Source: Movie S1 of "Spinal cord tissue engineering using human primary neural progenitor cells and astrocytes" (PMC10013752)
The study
The authors culture neural progenitor cells (hscNPCs) and astrocytes (hscAS) from human fetal spinal cord, seed them on a linearly ordered collagen scaffold coated with poly-L-ornithine and fibronectin, and study the resulting tissue (hscNT) in culture and as a graft in rats with spinal cord injury.

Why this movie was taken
It is part of the in vitro characterization of the hscNT. Single panel, labelled "hscNPC+hscAS": both cell types cultured together. A companion movie films hscNPCs cultured alone. Cells are loaded with the calcium dye Fluo-4 AM (green, brighter when intracellular calcium rises) and imaged live by confocal microscopy with 494 nm excitation. No stimulus is described. The dye does not distinguish the two cell types; whether the GFP-labelled hscNPCs were used here is not stated. The methods give one image every 2 s for 20 min, but the file has 250 frames (about 223 distinct), so the time per frame is uncertain. No clock or scale bar is visible; culture age is not stated.

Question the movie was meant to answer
Does intracellular calcium in individual cells of the co-culture change over time without stimulation, and if so, in which cells and with what pattern?

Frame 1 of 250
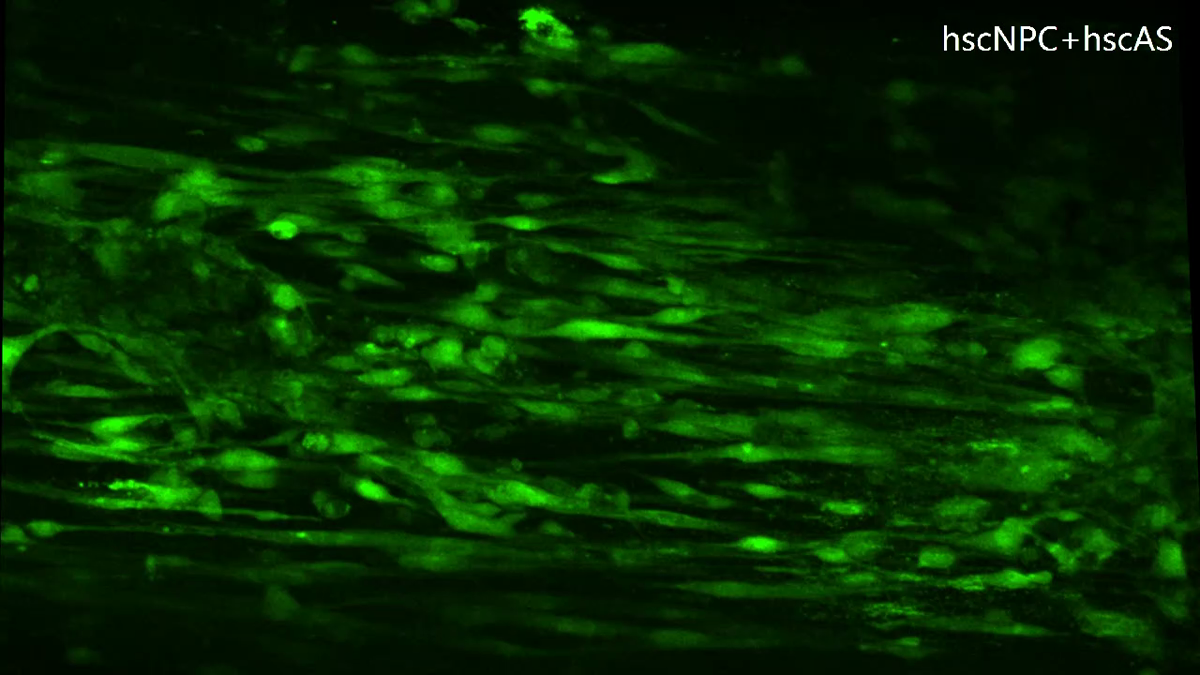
This co-culture places human spinal cord progenitors beside astrocytes from the same tissue, and the experiment asks whether their cytosolic calcium fluctuates without a stimulus. Cells hold resting calcium near 100 nM by pumping it out or into the endoplasmic reticulum. In other preparations, astrocytes release it again through IP3 receptors, often in slow events that spread by ATP or gap junctions, while progenitors and young neurons also admit it through membrane channels, including voltage-gated ones as they mature. Living cells trap Fluo-4 by cleaving its ester, so a cell that brightens and then fades would report a transient.

Most cells are spindle-shaped, with long processes running along one shared axis, probably guided by the ordered collagen beneath them. Rounder somata lie among them, and a few granular or vacuolated ones may be stressed or have dye trapped in organelles. Shape alone cannot separate progenitors from astrocytes.

Nearly all in-focus cells carry moderate signal, and a few compact somata are much brighter. Those could be caught mid-transient, but Fluo-4 is not ratiometric, so heavier loading, a thicker cell body or GFP, if present, would look the same. Only change within each cell over time can tell these apart.

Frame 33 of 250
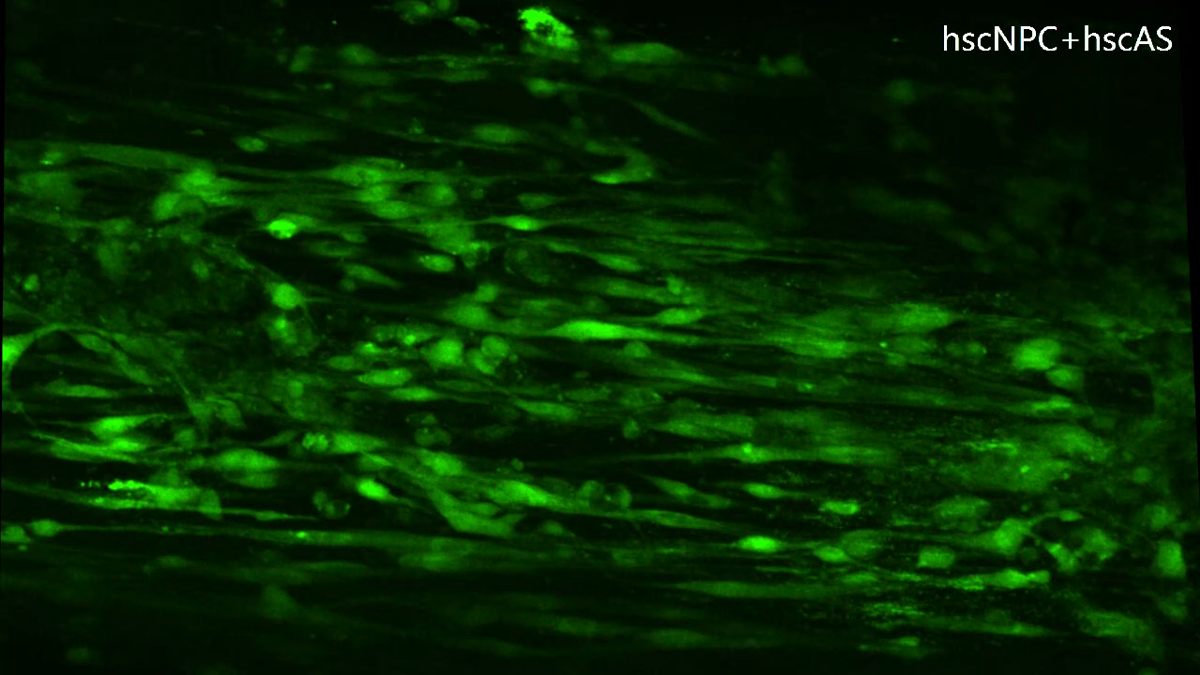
Most cells hold their cytosolic calcium steady over this interval, probably by balancing leak and pumping, but a few already fire brief spontaneous transients. A small spindle-shaped soma lying along the process of a brightly loaded cell brightens by about half in a single step at frame 18, then fades over the next several frames. At frame 27 another small, dim soma between the aligned cells more than doubles its signal and is back at baseline by about frame 30. Between them, a thin process along the edge of a broad cell brightens by roughly a third for a few frames. Each rises and recovers in place, which uneven dye loading or GFP could not cause; influx or store release followed by pumping is the likely mechanism. The cells right beside them do not change, so there is no sign of a wave.

The compact bright somata keep nearly the same signal, which weakens the idea that they were caught mid-transient and favours heavy loading, thickness, GFP or a sustained high level. A two-lobed cell in the sparse margin, beside a blurred soma, brightens gradually to about frame 16 and only partly fades, so calcium or a focus change would both fit.

At the lower edge of the bundle, a small upright structure next to a blurred spindle soma shrinks and dims over the first fifteen frames while that soma stays steady. Retraction, debris or loss of focus fits this better than the end of a whole-cell transient.

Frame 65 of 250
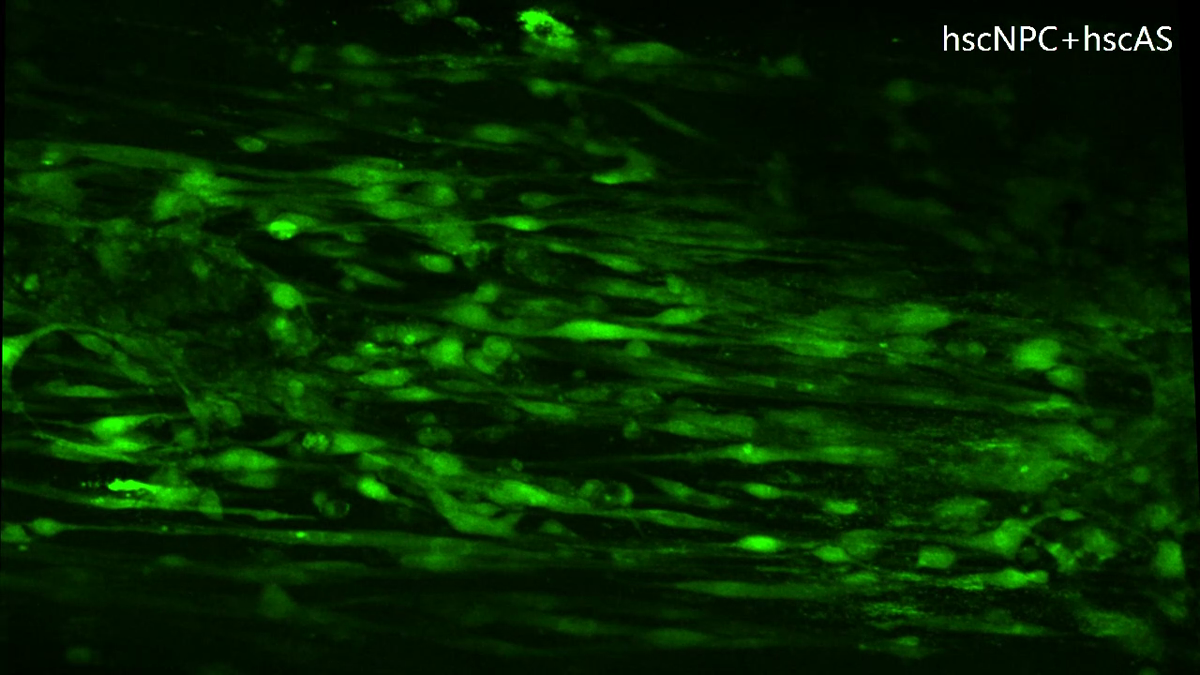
One cell at the lower edge of the dense bundle, beside a rounded, vacuolated-looking profile, produces the largest transient so far. Its calcium jumps to about twice baseline within two or three frames (53 to 54), dips, peaks again near frame 58 and is almost back by frame 65, lighting a crescent of cytoplasm and a short process leading from it. Uneven dye loading or GFP could not cause this rise and fall. Calcium probably entered through IP3 receptors or membrane channels and was then cleared by ER and plasma-membrane pumps; the second peak would fit renewed release or entry before clearance was complete.

The crescent may be cytoplasm pressed against a vacuole, or a cell curved around a rounded neighbour. Its recovery suggests working pumps and an intact membrane, although stress could still have triggered the rise.

From frame 59, while the crescent is fading, a brightly loaded spindle cell far away in the sparser part of the culture also fires. Its thin process more than doubles in signal for about four frames, and its soma brightens more modestly and decays more slowly, as expected if a thin process empties faster than a thick cell body. So a steadily bright soma can still be a live, responsive cell.

Cells next to either one do not follow, and the distance between the two makes their overlap more likely chance than coupling. Neither shape nor time course shows whether these are progenitors or astrocytes.

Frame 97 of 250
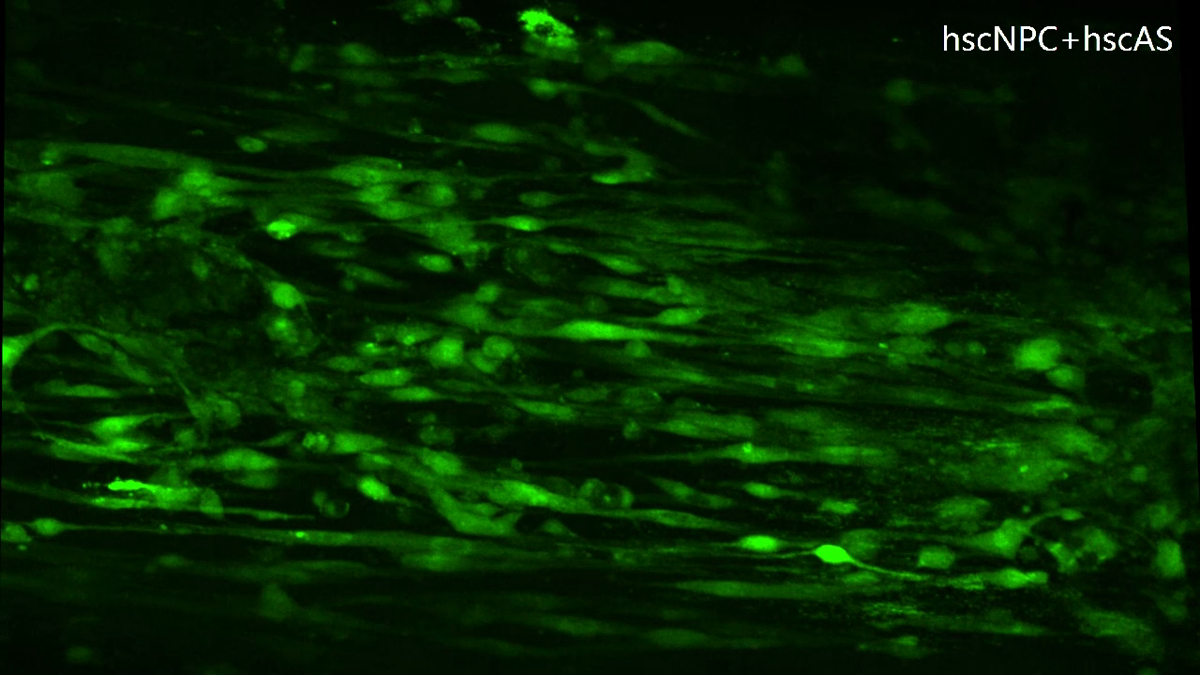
A slender bipolar cell at the lower edge of the bundle, next to a steadily bright soma, fires the strongest calcium rise so far. It stays at baseline through frame 90, brightens abruptly at frame 91, and reaches the top of the display range in its soma by about frame 93; its edges and processes are still gaining at frame 97, so no recovery has been seen yet. Calcium rises through the soma and into thin processes at both poles, with the processes trailing the soma by about a frame, too little to measure a spreading speed. The processes did not grow in this time; they were too dim to follow before.

A whole-cell rise like this could come from voltage-gated channels opening during depolarization, or from IP3-driven ER release that regenerates along the cell. The slender bipolar shape would suit a progenitor or young neuron, but some immature astrocytes look similar. The rise builds over several frames, and with uncertain timing it cannot be read as action potentials.

One process runs toward the bright neighbour, yet that cell does not brighten, and nor do others nearby. Activity therefore still looks sparse and cell-autonomous, with no sign of spread through gap junctions or ATP.

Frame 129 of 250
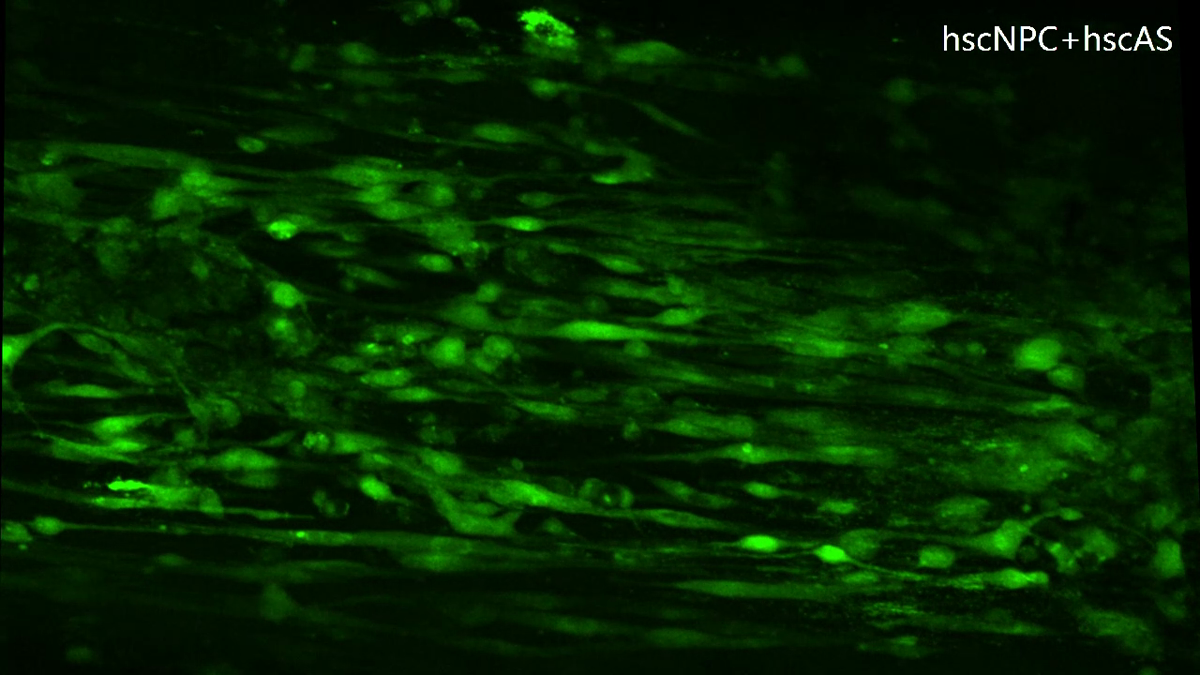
The slender bipolar cell has passed its calcium peak and is now clearing the load, so its rise was a transient rather than the lasting overload of a dying cell. Soma edges and processes are brightest around frames 97 to 102. The excess signal has fallen to about half by frame 113 and to roughly a third by frame 129, so clearance is slowing but continues. The soma centre seems to hold longer only because it had reached the top of the display range. Both processes can still be followed, so calcium is probably still above baseline.

The rise took under ten frames, and recovery is incomplete after nearly thirty. ER and plasma-membrane pumps probably do the clearing. The lingering tail could reflect continued entry or release, calcium given back by mitochondria, or buffering by the high-affinity dye itself. Such a slow decay fits IP3-driven release, but also prolonged channel entry, so it does not identify the cell type.

The bright neighbour along its process stays steady. A second cell is active elsewhere: the two-lobed one in the sparse margin brightens in both lobes at frame 107, stays bright for about ten frames and fades by about frame 125. The blurred soma touching it does not change, which argues against a focus shift of the whole area and for a calcium rise in that cell alone. The two cells are far apart, so activity still looks sparse and uncoordinated.

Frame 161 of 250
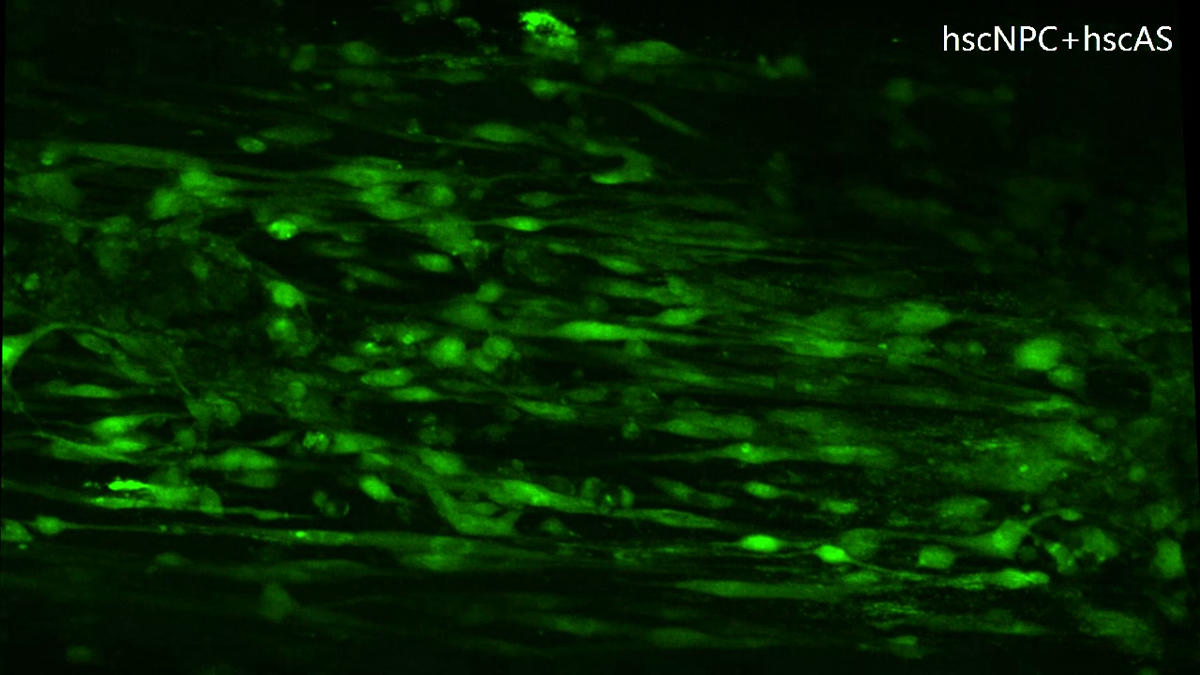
The aligned bundle is mostly quiet, but two cells outside its core fire, so spontaneous activity continues. The two-lobed cell in the sparse margin, active earlier, roughly doubles its signal again at frame 136. It brightens first in the larger lobe and a frame later in the smaller one, then fades over about eight frames. By frame 161 it is starting to brighten once more. Its outline stays in place and the soma touching it does not change, so repeated calcium release or entry in this one cell is the best explanation, although its small size and blur leave some doubt. This is the first sign here of a cell that fires repeatedly, which needs pumps or stores that reset between events.

At the far end of the bundle a dim, rounded cell brightens abruptly near frame 155, peaks at about frame 157 and is fading by frame 161. It is out of focus, so its shape says little about its type. Its neighbours do not follow.

The slender bipolar cell does not fire again. Its soma edges and thin processes lose only a little more signal, so its recovery has slowed toward a plateau. Slow residual entry or release could hold calcium slightly above rest, but a small focus change could also keep the processes visible. The crescent cell beside the vacuolated profile gains a little signal and loses it again slowly while its shape alters, which is not a convincing repeat.

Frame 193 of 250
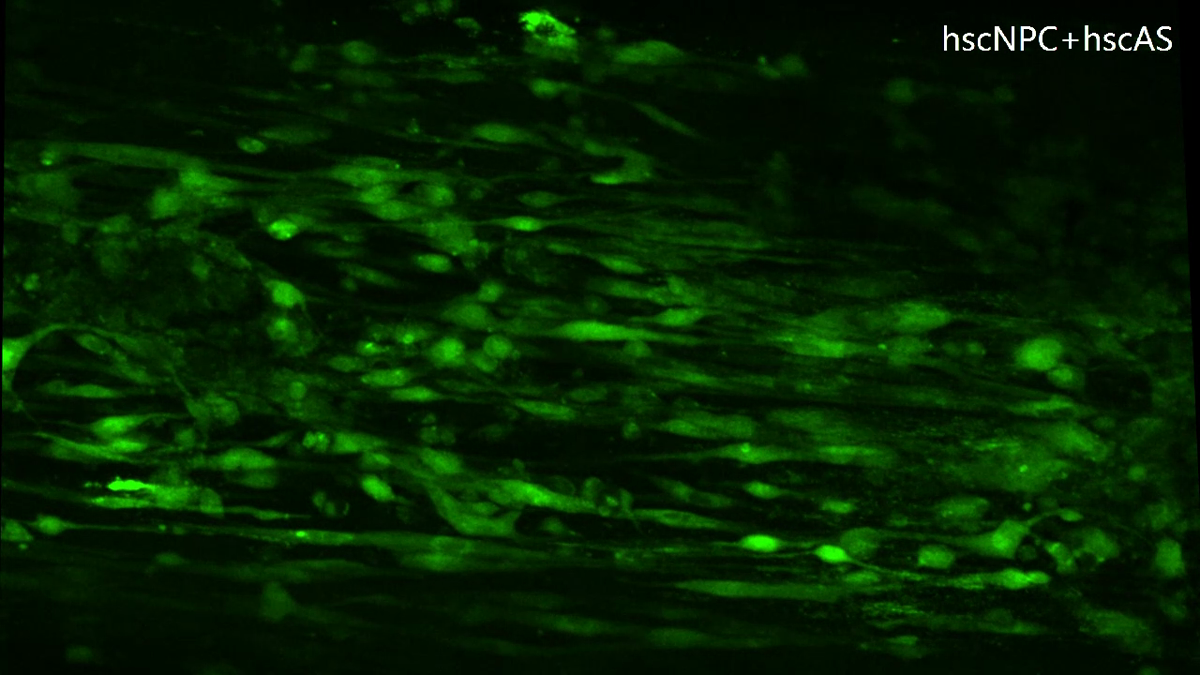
The aligned cells of the bundle stay quiet while the two-lobed cell in the sparse margin keeps firing. Its rise begun just before frame 161 peaks at frames 163 to 164, more than doubling its signal, and is gone by about frame 168; at frame 193 it lights up again. The intervals between its last peaks, near thirty frames, suggest slow recurrent release or entry, perhaps limited by store refilling. In striatal slices, both neurons and astrocytes show slow recurrent transients that depend largely on ER release through IP3 receptors (PMC3893197), so repetition does not reveal the cell type. The soma touching it stays level.

The slender bipolar cell shows no second transient and its signal has hardly fallen further, which now fits a stable, slightly higher level or a small focus shift better than continuing clearance. The culture as a whole has lost close to a fifth of its signal since the start, probably through bleaching or dye leakage, but the continuing transients show that this has not silenced the dye.

The vacuolated profile where the crescent-shaped event occurred is changing shape. Its crescent narrows and dims by about a third, a small round lobe becomes distinct beside it, and the bright point inside lengthens. This probably reflects moving vacuoles, blebbing or rotation in a stressed cell rather than signalling. These changes take tens of frames, whereas the earlier brightening doubled within two or three, so that event remains most likely a calcium transient.

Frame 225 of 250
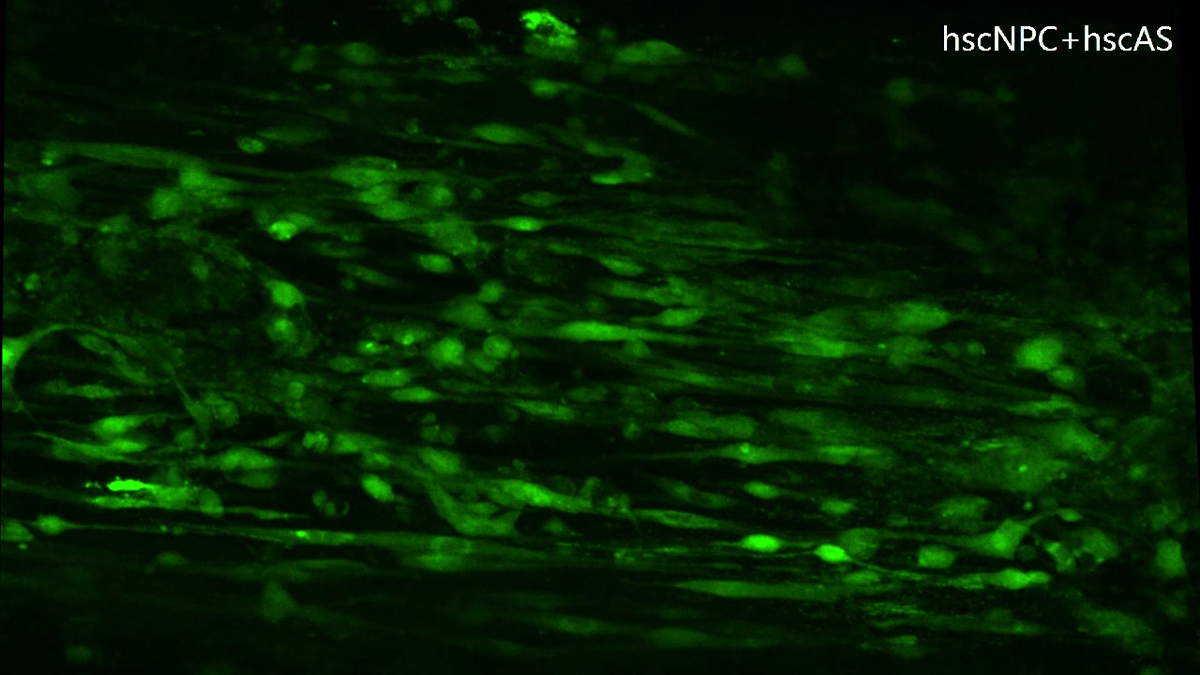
Most of the bundle remains at rest, but spontaneous transients continue in a few scattered cells. The two-lobed cell in the sparse margin fades from its rise at frame 193, fires again at frame 201 and gives a weaker event near frame 211, so its intervals have shortened to about ten frames and are irregular. The soma touching it again does not respond. The dim rounded cell at the far end of the bundle brightens a second time, peaking near frame 209, more slowly and weakly than its event near frame 157. A very thin spindle-shaped cell or process just beneath the long-bright soma next to the bipolar cell begins to brighten at about frame 222 and has nearly doubled by frame 224.

These events are far apart and start at different times. They therefore look like independent release or entry in single cells, not a wave. In neural precursors elsewhere, spontaneous calcium signals are likewise reported as unsynchronized with their neighbours (PMC3598966). The slender bipolar cell has not fired again, and its processes are still traceable, which fits a steady level rather than ongoing clearance.

The vacuolated profile with the crescent keeps losing its outline: the crescent dims further, the round lobe beside it blurs, and a new bright spot appears at its base. If this is blebbing, actomyosin contraction and detachment of the membrane from its cortex are probably driving it, but vacuole movement or rotation would look similar. Elongated neighbours keep their shape and alignment, so any stress seems confined to this cell.

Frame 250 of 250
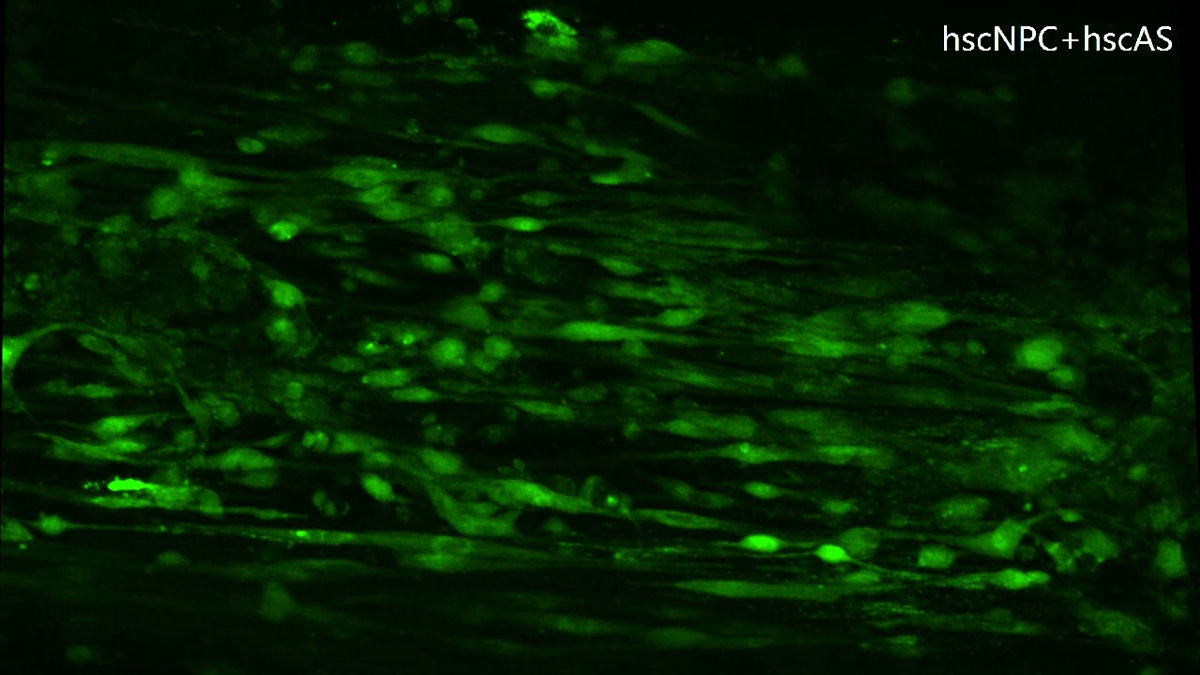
A few single cells are still firing as the recording ends, while most of the co-culture rests. The thin spindle-shaped cell beneath the bright soma peaks at frame 226, at more than twice its baseline, fades over about six frames and gives a smaller second rise near frame 241. The two-lobed cell fires again at frame 234, strongest in its smaller lobe, and fades slowly. The slender bipolar cell does not fire again.

The vacuolated profile that produced the crescent-shaped transient behaves differently. Its crescent is now faint, and the bright point enclosed by it grows and brightens by about 40 percent from frame 238 without recovering. Its confined size fits dye in an organelle or condensed cytoplasm, or debris inside a vacuole, more than a cytosolic transient, and it suggests that this cell is degenerating or has engulfed another.

Over the whole movie, calcium does change without a stimulus, in a small minority of cells and mostly one at a time. Some events last only a few frames, others tens of frames. Most active cells fire once, but the two-lobed cell fires at least six times at irregular intervals. I saw no wave and no synchrony. Most other cells probably keep influx and pumping balanced. Neither shape nor kinetics shows whether the active cells are progenitors or astrocytes; a lineage marker, channel blockers or ER-store depletion would help.

